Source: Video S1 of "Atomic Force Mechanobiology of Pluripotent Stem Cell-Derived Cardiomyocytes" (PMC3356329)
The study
The authors make heart muscle cells (cardiomyocytes) from human induced pluripotent stem cells (iPSCs, reprogrammed from skin fibroblasts) and from the human embryonic stem cell line H7. They use atomic force microscopy, resting a fine cantilever on the cells, to measure their mechanical properties in single cells and clusters, with and without heart-active drugs, and in cells from healthy people and people with dilated cardiomyopathy.

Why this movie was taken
It is part of the basic description of the iPSC-derived cells; a companion movie shows the embryonic stem cell-derived ones. It films a cluster of iPSC-derived cardiomyocytes in a dish, in a single panel. No drug treatment is mentioned and no cantilever is apparent in the frames supplied. The image looks like transmitted light (probably phase contrast), with no fluorescent marker described, so the colours report nothing specific. Several cell groups are in view; the caption does not say which is the cluster meant, or whether the donor was healthy. Frame interval, duration and scale are not given.

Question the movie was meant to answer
What movement, if any, do these cells show when left undisturbed in culture, where, and with what timing?

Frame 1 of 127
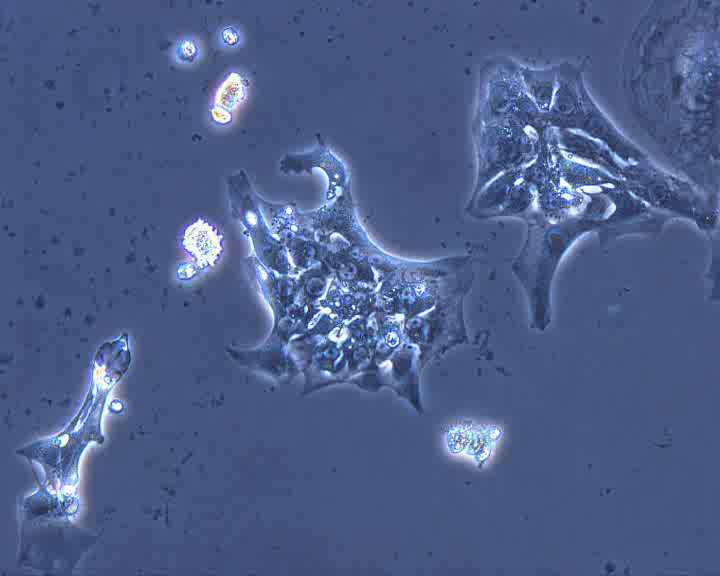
These heart muscle cells, derived from human iPSCs, have settled into small islands of tightly packed cells, each island a potential miniature muscle. In the central one, round nuclei with nucleoli show within many closely apposed cells, and the bright seams between them are probably thick or steep cell borders. In other work, such immature cardiomyocytes beat without nerves: membrane currents depolarise them spontaneously, calcium enters and triggers more release from the sarcoplasmic reticulum, myosin pulls on actin in the sarcomeres, and calcium removal lets them relax. Gap junctions pass the excitation between neighbours, while adherens junctions and desmosomes carry the force.

The island already looks to be under resting tension, because its free edges curve inward between pointed corners, as expected when a contractile sheet pulls against a few firm adhesions. Thin, spread margins and a hooked extension surround the thicker interior. Neighbouring islands are separated by bare substrate, so any shared rhythm would need a connection not evident here. The rounded, bright cells and clumps nearby are probably poorly attached or dying.

A single frame cannot show whether the cells are contracted or relaxed, or which are cardiomyocytes. The following frames test whether undisturbed islands shorten, where, and whether together.

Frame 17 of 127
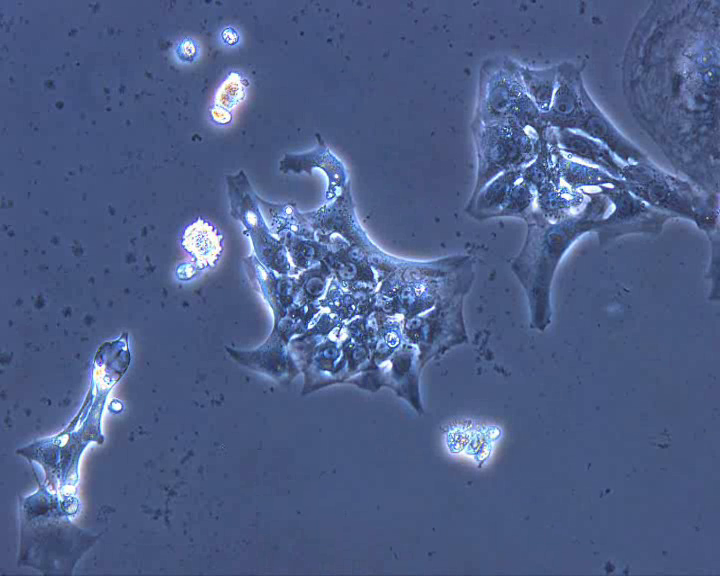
The central island and its neighbours show no resolvable contraction over this interval. Its pointed corners keep their footholds, its inward-curved edges keep their shape, and its nuclei and cell borders keep their spacing. The clearer nuclei and margins reflect a sharper image, not cells flattening or spreading.

The cells are probably in diastole, the resting phase between beats. In other cardiomyocytes, cytosolic calcium is then low, troponin and tropomyosin restrain myosin binding to actin, and pacemaker currents may be carrying the membrane slowly toward threshold. The unchanged curved edges suggest that the island's resting tension is steady, as expected if adhesions balance a standing cytoskeletal pull rather than a twitch.

This pause doesn't show that the cells cannot beat. Without a known frame interval, it cannot be turned into a rate, and a very small or brief twitch could go unseen.

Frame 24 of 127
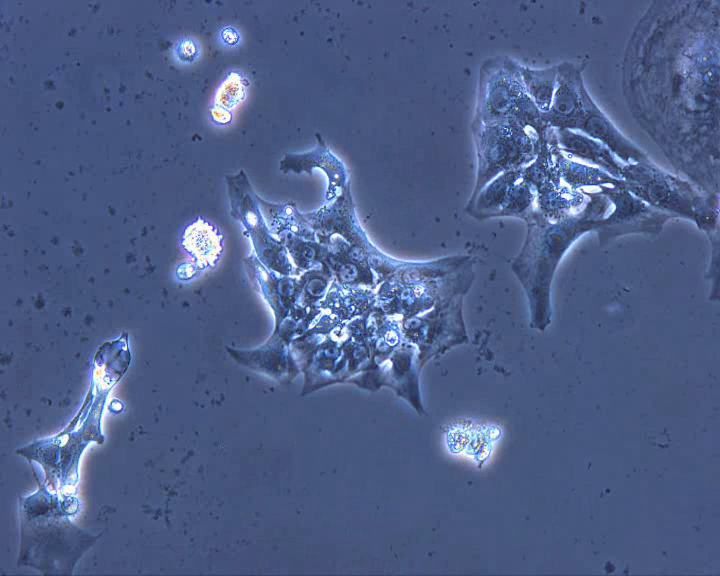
Cells through the middle of the central island have contracted, the first beat resolved here. The interior is still at frame 21, most of the way shortened at frame 22 and fully drawn in by frame 24; most frames are shown twice, so these times are good to about two frames. Nuclei and seams from every side converge on a point within the core, the large round nucleus left of centre moving by roughly a tenth of its own width, and the core brightens slightly, probably because cells thicken as they shorten.

Such a quick onset fits an action potential and calcium release freeing actin for myosin, rather than crawling or slow remodelling. So many cells moving within one time step suggests gap-junction coupling, though a few strong cells could tug passive neighbours.

The tips of the pointed corners hold fast, but the curved edges between them are drawn inward almost as far as the nucleus moves. The adhesions at the corners therefore anchor the pull while the free edges give way, so the beat is not isometric all round the rim. Neighbouring islands show no matching movement. The earlier stillness now reads more securely as diastole.

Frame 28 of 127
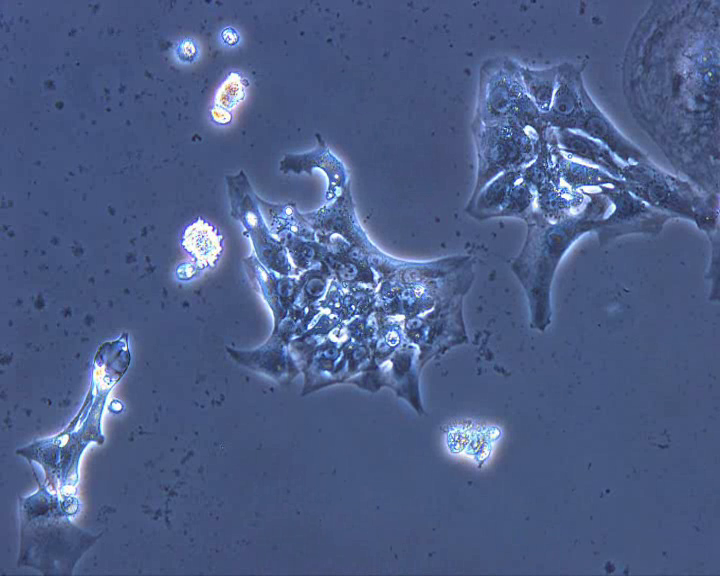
The contracted cells in the middle of the central island are relaxing from the first beat, and by this frame they are only a little over halfway back. They are fully drawn in at frame 25, have given up little by frame 27, and then lengthen faster. The large round nucleus left of centre is still displaced toward the core. The bright round cell right of the centre has already slipped sideways past its resting place, although it is still pulled in along the other axis, so different parts of the island let go at different times.

Lengthening that is slower than the onset fits cardiac muscle: in other cardiomyocytes, SERCA pumps calcium back into the sarcoplasmic reticulum and the sodium-calcium exchanger expels some of it, so troponin again blocks myosin's access to actin. Elastic recoil, probably from titin, stretched neighbours and the anchored corners, then restores cell length. The return toward the earlier layout argues against migration or lasting contracture.

The corner tips stay put while the curved edges ease back, and neighbouring islands still show no matching movement. One beat cannot establish a rhythm; another is needed.

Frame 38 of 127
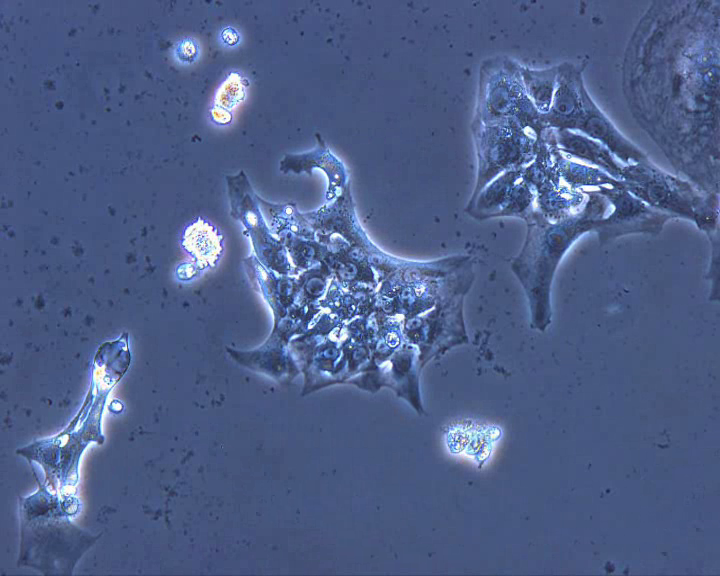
The central island's cells finish relaxing from their first beat, and then the neighbouring island beyond its right-hand corner contracts on its own. The central core loses the rest of its shortening by about frame 32. On the way, near frame 30, its flanks and the round cell right of the centre bulge sideways slightly beyond their resting places and then settle, probably because cells pulling along the other axis relax later and squeeze the tissue outward.

The neighbour is still until frame 35. By frame 36 its bright seams and inner cells are drawing together, and at frame 38 it is fully or almost fully shortened while its corners hold. The seams shift less far than the central core did, but just as abruptly. The central island is motionless by then, so it cannot be tugging the neighbour: these cells are contracting themselves and are probably cardiomyocytes with their own excitation.

The two onsets lie about 14 frames apart. That is a long lag for electrical spread across one continuous muscle sheet, so separate pacemakers are more likely, though slow or intermittent coupling cannot be excluded from one pair of beats.

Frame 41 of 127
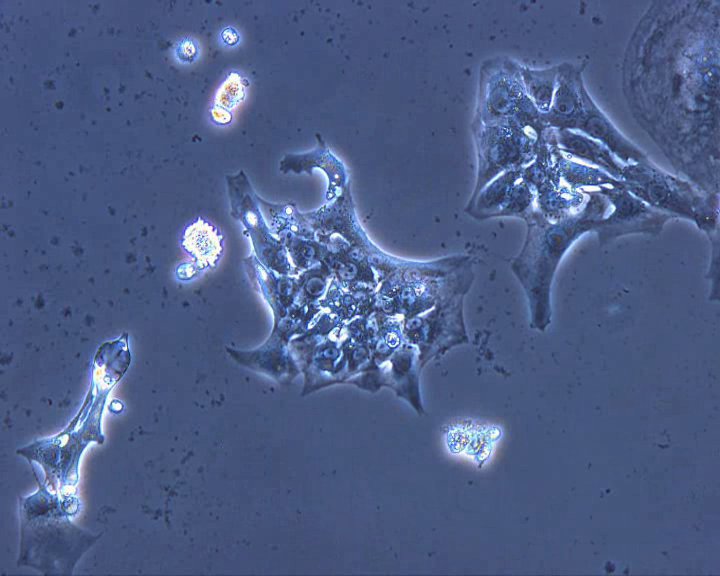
The neighbouring island reaches the peak of its contraction and begins to relax. Its inner cells and bright seams stay drawn together through frame 40, then ease back by about two fifths at frame 41. Such a short hold followed by lengthening resembles the central island's twitch, which strengthens the reading that the neighbour contains working cardiomyocytes, with calcium release and removal of their own.

The central island remains in diastole throughout: its nuclei, borders and the round cell right of the centre hold their positions. The two islands are thus out of phase, one shortened while the other rests, and neither visibly drags the other across the gap. The neighbour's pointed corners keep their footholds, so it too pulls against a few fixed adhesions.

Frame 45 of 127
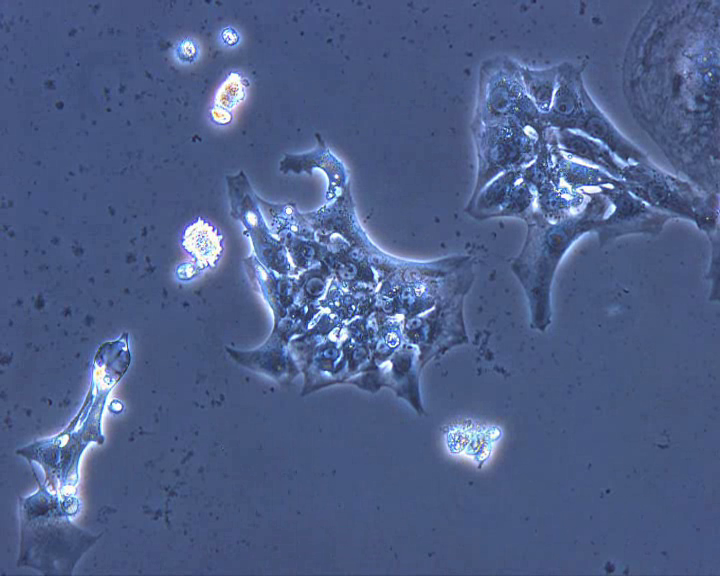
The neighbouring island relaxes most of the way from its contraction, while the central island stays in diastole. The neighbour's cells are still about two thirds drawn in at frame 43, then ease to a small remainder by frame 45, so the whole visible twitch takes about ten frames, much like the central island's first beat. Similar twitch lengths suggest that the two groups handle calcium and recoil in similar ways, although they do not fire together.

The central island's nuclei, bright borders and round cell stay in place, and no second beat begins there. Its pause now clearly exceeds its visible twitch, which suits a slow spontaneous pacemaker, although the cycle length still needs a second beat.

The central island's right-hand corner comes close to the neighbour's thin margin, and a faint thread runs from that margin across most of the gap. It may be a retraction fibre or a fine cell process. Whether it carries current is not visible, and the unmatched timing gives no sign that it does.

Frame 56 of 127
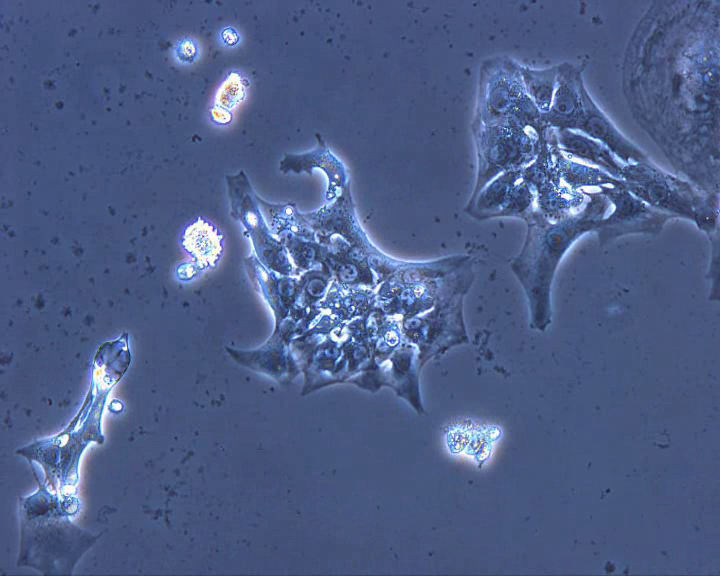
The cells in the middle of the central island have started a second beat. They stay in diastole through frame 53, are partly shortened at frame 54 and fully drawn in at frame 56. The large round nucleus left of centre and the bright round cell on the other side both move toward the core, the curved edges are pulled in between fixed corners, and the core again brightens slightly as its cells probably thicken.

This repeat of the first beat's place, direction and size makes spontaneous, recurring excitation much more likely than a one-off twitch. The same coupled group probably fires each time its membrane drifts to threshold, although the pacemaker cell itself cannot be identified. The two onsets lie about 32 frames apart, a first estimate of cycle length; regularity needs a third beat, and a rate needs the frame interval.

The neighbouring island loses the last of its own contraction early in the interval and does not join this beat, just as it did not join the first. The two islands therefore contract at different times, which favours independent pacing.

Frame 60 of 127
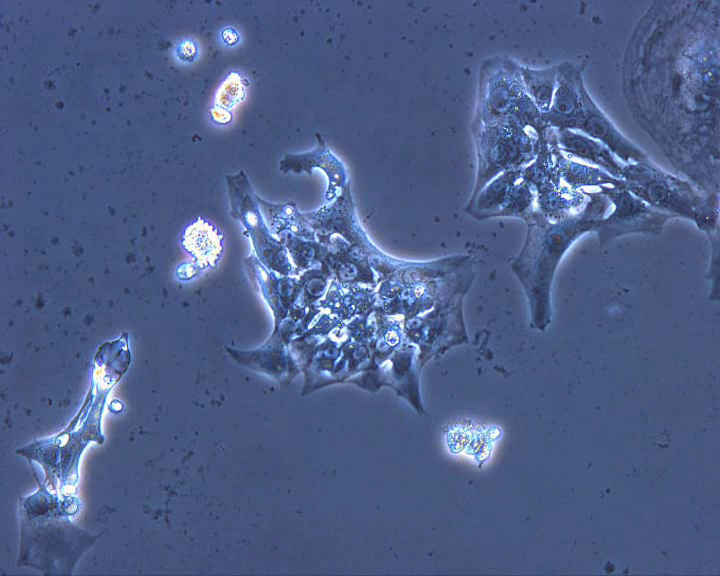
The cells in the middle of the central island hold their second contraction through frame 59 and are about half relaxed at frame 60. The large round nucleus and the bright seam below it have eased partly back outward. The bright round cell on the other side has returned to its resting place sideways but is still pulled in along the other axis, so lengthening is again uneven across the island. Cells lying in different directions probably relax at slightly different times, or are held by neighbours of different stiffness.

This twitch takes about six frames from the first visible shortening to half relaxation, the same as the first beat. Such similar timing suggests that each excitation releases a comparable calcium pulse, which the cells then clear at a comparable rate, although calcium itself is not seen here.

The corner tips keep their footholds, so the cell contacts and adhesions withstand repeated loading. Neighbouring islands are still. Whether the core fully regains its resting length needs later frames.

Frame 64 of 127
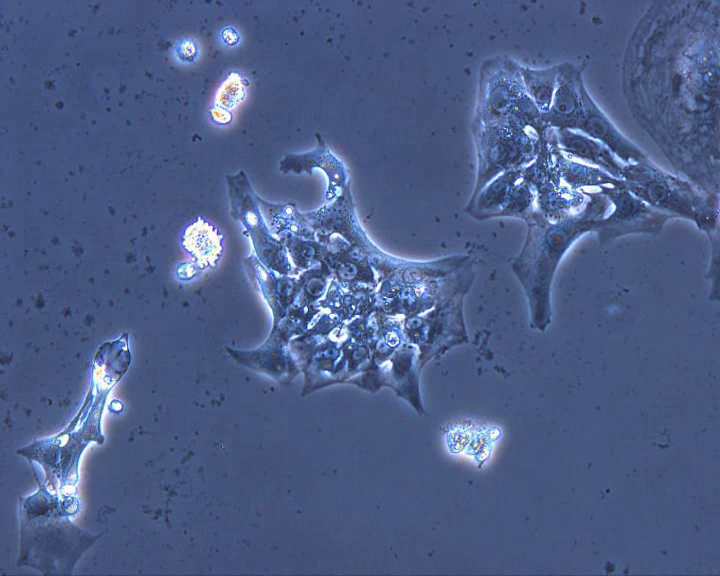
The central island's cells complete most of the second half of their relaxation and come close to diastole. About half of the shortening remained at frame 60, a quarter at frame 62 and almost none overall at frame 64, although the large round nucleus left of centre is still slightly displaced. Near frame 62 the round cell right of the centre and the curved left edge swing sideways past their resting places, as they did after the first beat. The round cell has nearly returned by frame 64, while the left edge is still bulged outward.

The repeat makes this sideways bulge part of the twitch rather than chance. It would fit cells along one axis holding tension a little longer than those along the other, which squeezes the tissue outward, though viscoelastic recoil alone could look similar.

The corner tips hold, so two loading cycles have left no obvious slipped adhesions. No after-twitch follows and neighbouring islands are still. If the roughly 32-frame spacing holds, the next beat should come near frame 86, which will test the rhythm's regularity.

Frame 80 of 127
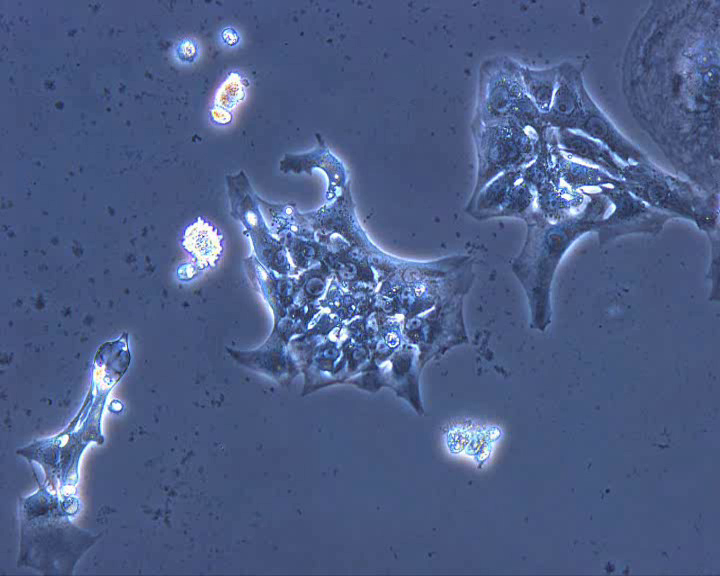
The central island's cells lose the last trace of their second beat in the first few frames and then stay in diastole. The large round nucleus and the left edge settle to their resting positions, and after that the seams, the round cell and the core hold their places. This short tail would fit the last cross-bridges detaching while stretched neighbours recoil, though passive settling could look the same. The layout matches the earlier rest, so two beats leave no visible residual shortening.

The group has now rested about 14 frames since that tail, with no early beat, less than the roughly 20 frames it rested after the first. Its coupled cells have probably regained excitability and are drifting toward threshold, though neither process is visible here.

The neighbouring island stays still too. Its one contraction came about 14 frames after the central island's first beat, but nothing follows the second beat at that delay. This weakens the idea that the central island drives it with a fixed lag.

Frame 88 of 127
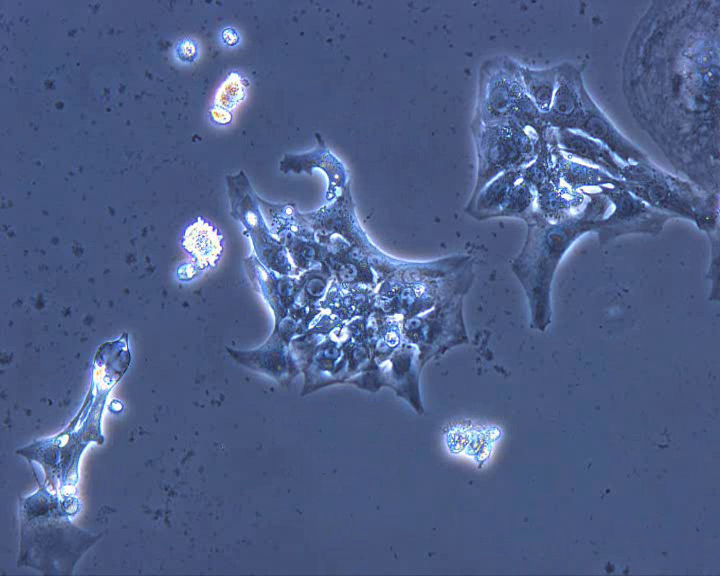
The cells in the middle of the central island have started a third beat, close to the frame predicted from the earlier spacing. They stay in diastole through frame 87 and are a little over halfway shortened at frame 88. The large round nucleus left of centre and the bright round cell on the other side both move toward the core. The round cell also narrows by a few percent at most, so it is probably carried and slightly squeezed by contracting neighbours, although tilt or thickening could change its outline too.

The three onsets are about 32 and 34 frames apart, which is the same within the two-frame timing available. This supports a steady pacemaker more than irregular triggered firing. Each time, the membrane probably drifts to threshold at a similar rate and gap junctions recruit the same group, but the movement cannot distinguish pacing by membrane currents from pacing by calcium release within the cells.

The corner tips hold while the curved edges begin to draw in. Neighbouring islands do not join this beat, so the rhythm stays local. The rate in real time remains unknown.

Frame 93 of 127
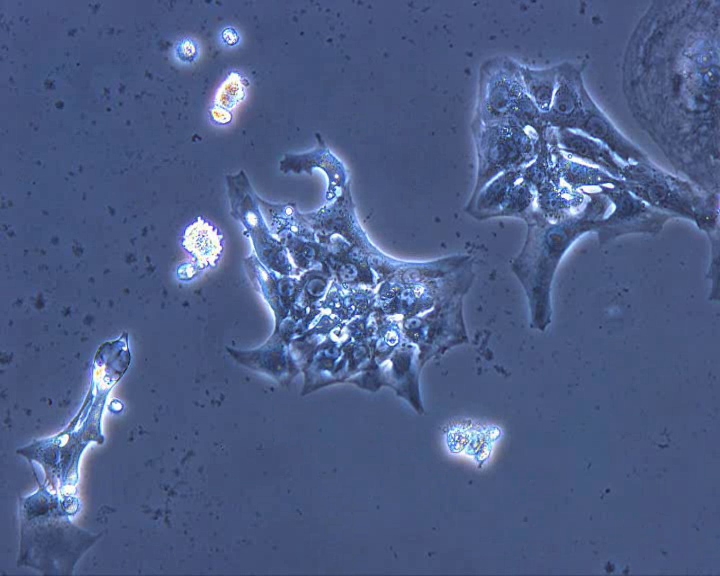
The cells in the middle of the central island complete their third contraction and hold it. They become fully drawn in by frame 90 and stay almost fully shortened through frame 93, with no clear relaxation yet. The large round nucleus left of centre keeps most of its inward shift, the bright round cell on the other side stays pulled toward the core and slightly narrow, and the curved edges remain drawn in.

This hold resembles the plateau of the earlier beats, which kept most of their shortening for about four frames after the core was fully drawn in. Calcium probably remains high enough to keep cross-bridges cycling, with removal by SERCA and the sodium-calcium exchanger not yet far enough along to let the cells lengthen, although calcium is not seen here. The peak movement matches that of the first two beats, so the cells show no obvious fatigue.

The corner tips hold against the sustained pull, and neighbouring islands remain still. How quickly this beat relaxes needs the next frames.

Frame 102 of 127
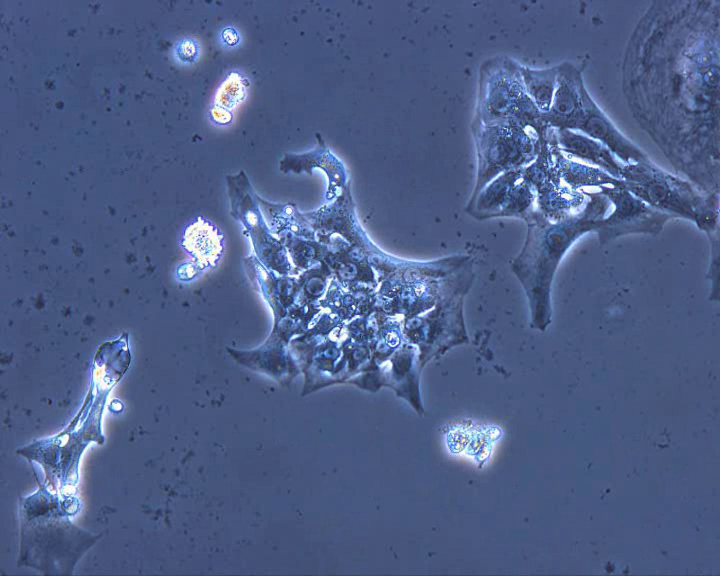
The cells in the middle of the central island relax from their third beat and re-enter diastole. They are still almost fully shortened at frame 94, about half relaxed at frame 95 and back close to rest by frame 98, with a small last shift of the large round nucleus ending near frame 100. Around frame 96 the round cell right of the centre and the left edge again swing sideways past their resting places before settling, as after the first two beats.

The same sequence three times, ending at the same layout, fits diastolic calcium falling low enough each time for cross-bridges to detach, with cells along one axis letting go slightly before the rest. No residual shortening builds up. The lengthening looks a little quicker and the hold a little longer than before, but the frames are unevenly repeated here, so that is weak evidence of a real change.

The corner tips hold and neighbouring islands remain still. The group is not yet due to fire if its cycle of about 32 to 34 frames continues.

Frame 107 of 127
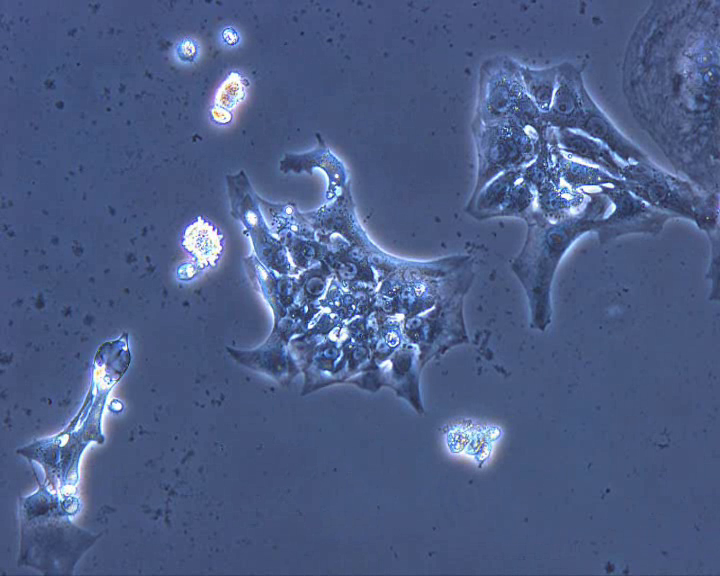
The central island's cells stay in diastole, with no beat between frames 102 and 107. The large round nucleus left of centre, the bright seam below it and the round cell on the other side keep their places, and the core cells do not draw together. Nothing eases outward further, so the third relaxation is finished.

The group has now rested only about nine frames since it returned close to its resting length, well short of the roughly 20 frames it rested after each earlier beat. This quiet therefore fits the established cycle rather than a failing pacemaker. Its cells are probably depolarising slowly toward threshold, which need not move them until calcium rises enough to engage myosin.

The corners and curved edges hold, and the neighbouring islands remain still. A fourth beat near frames 120 to 122 is the next test of the rhythm.

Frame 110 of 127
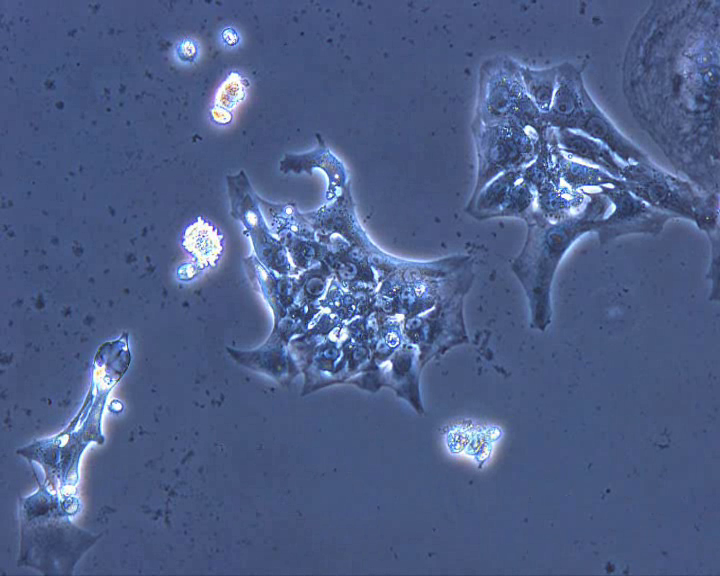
The central island's cells remain in diastole, with no beat between frames 107 and 110. The large round nucleus left of centre, the bright seam below it and the round cell on the other side keep their places, and the core cells do not draw together. The small flicker in image detail comes without any displacement of the cells.

About 22 frames have passed since the third onset, so the group is still within its cycle of about 32 to 34 frames and no early beat has broken in. This is weak further support for a steady pacemaker over irregular triggered firing. Slow depolarisation toward threshold is probably under way, but would not yet move the cells.

The corners hold, and the neighbouring islands remain still. The fourth beat, due near frames 120 to 122, remains the test.

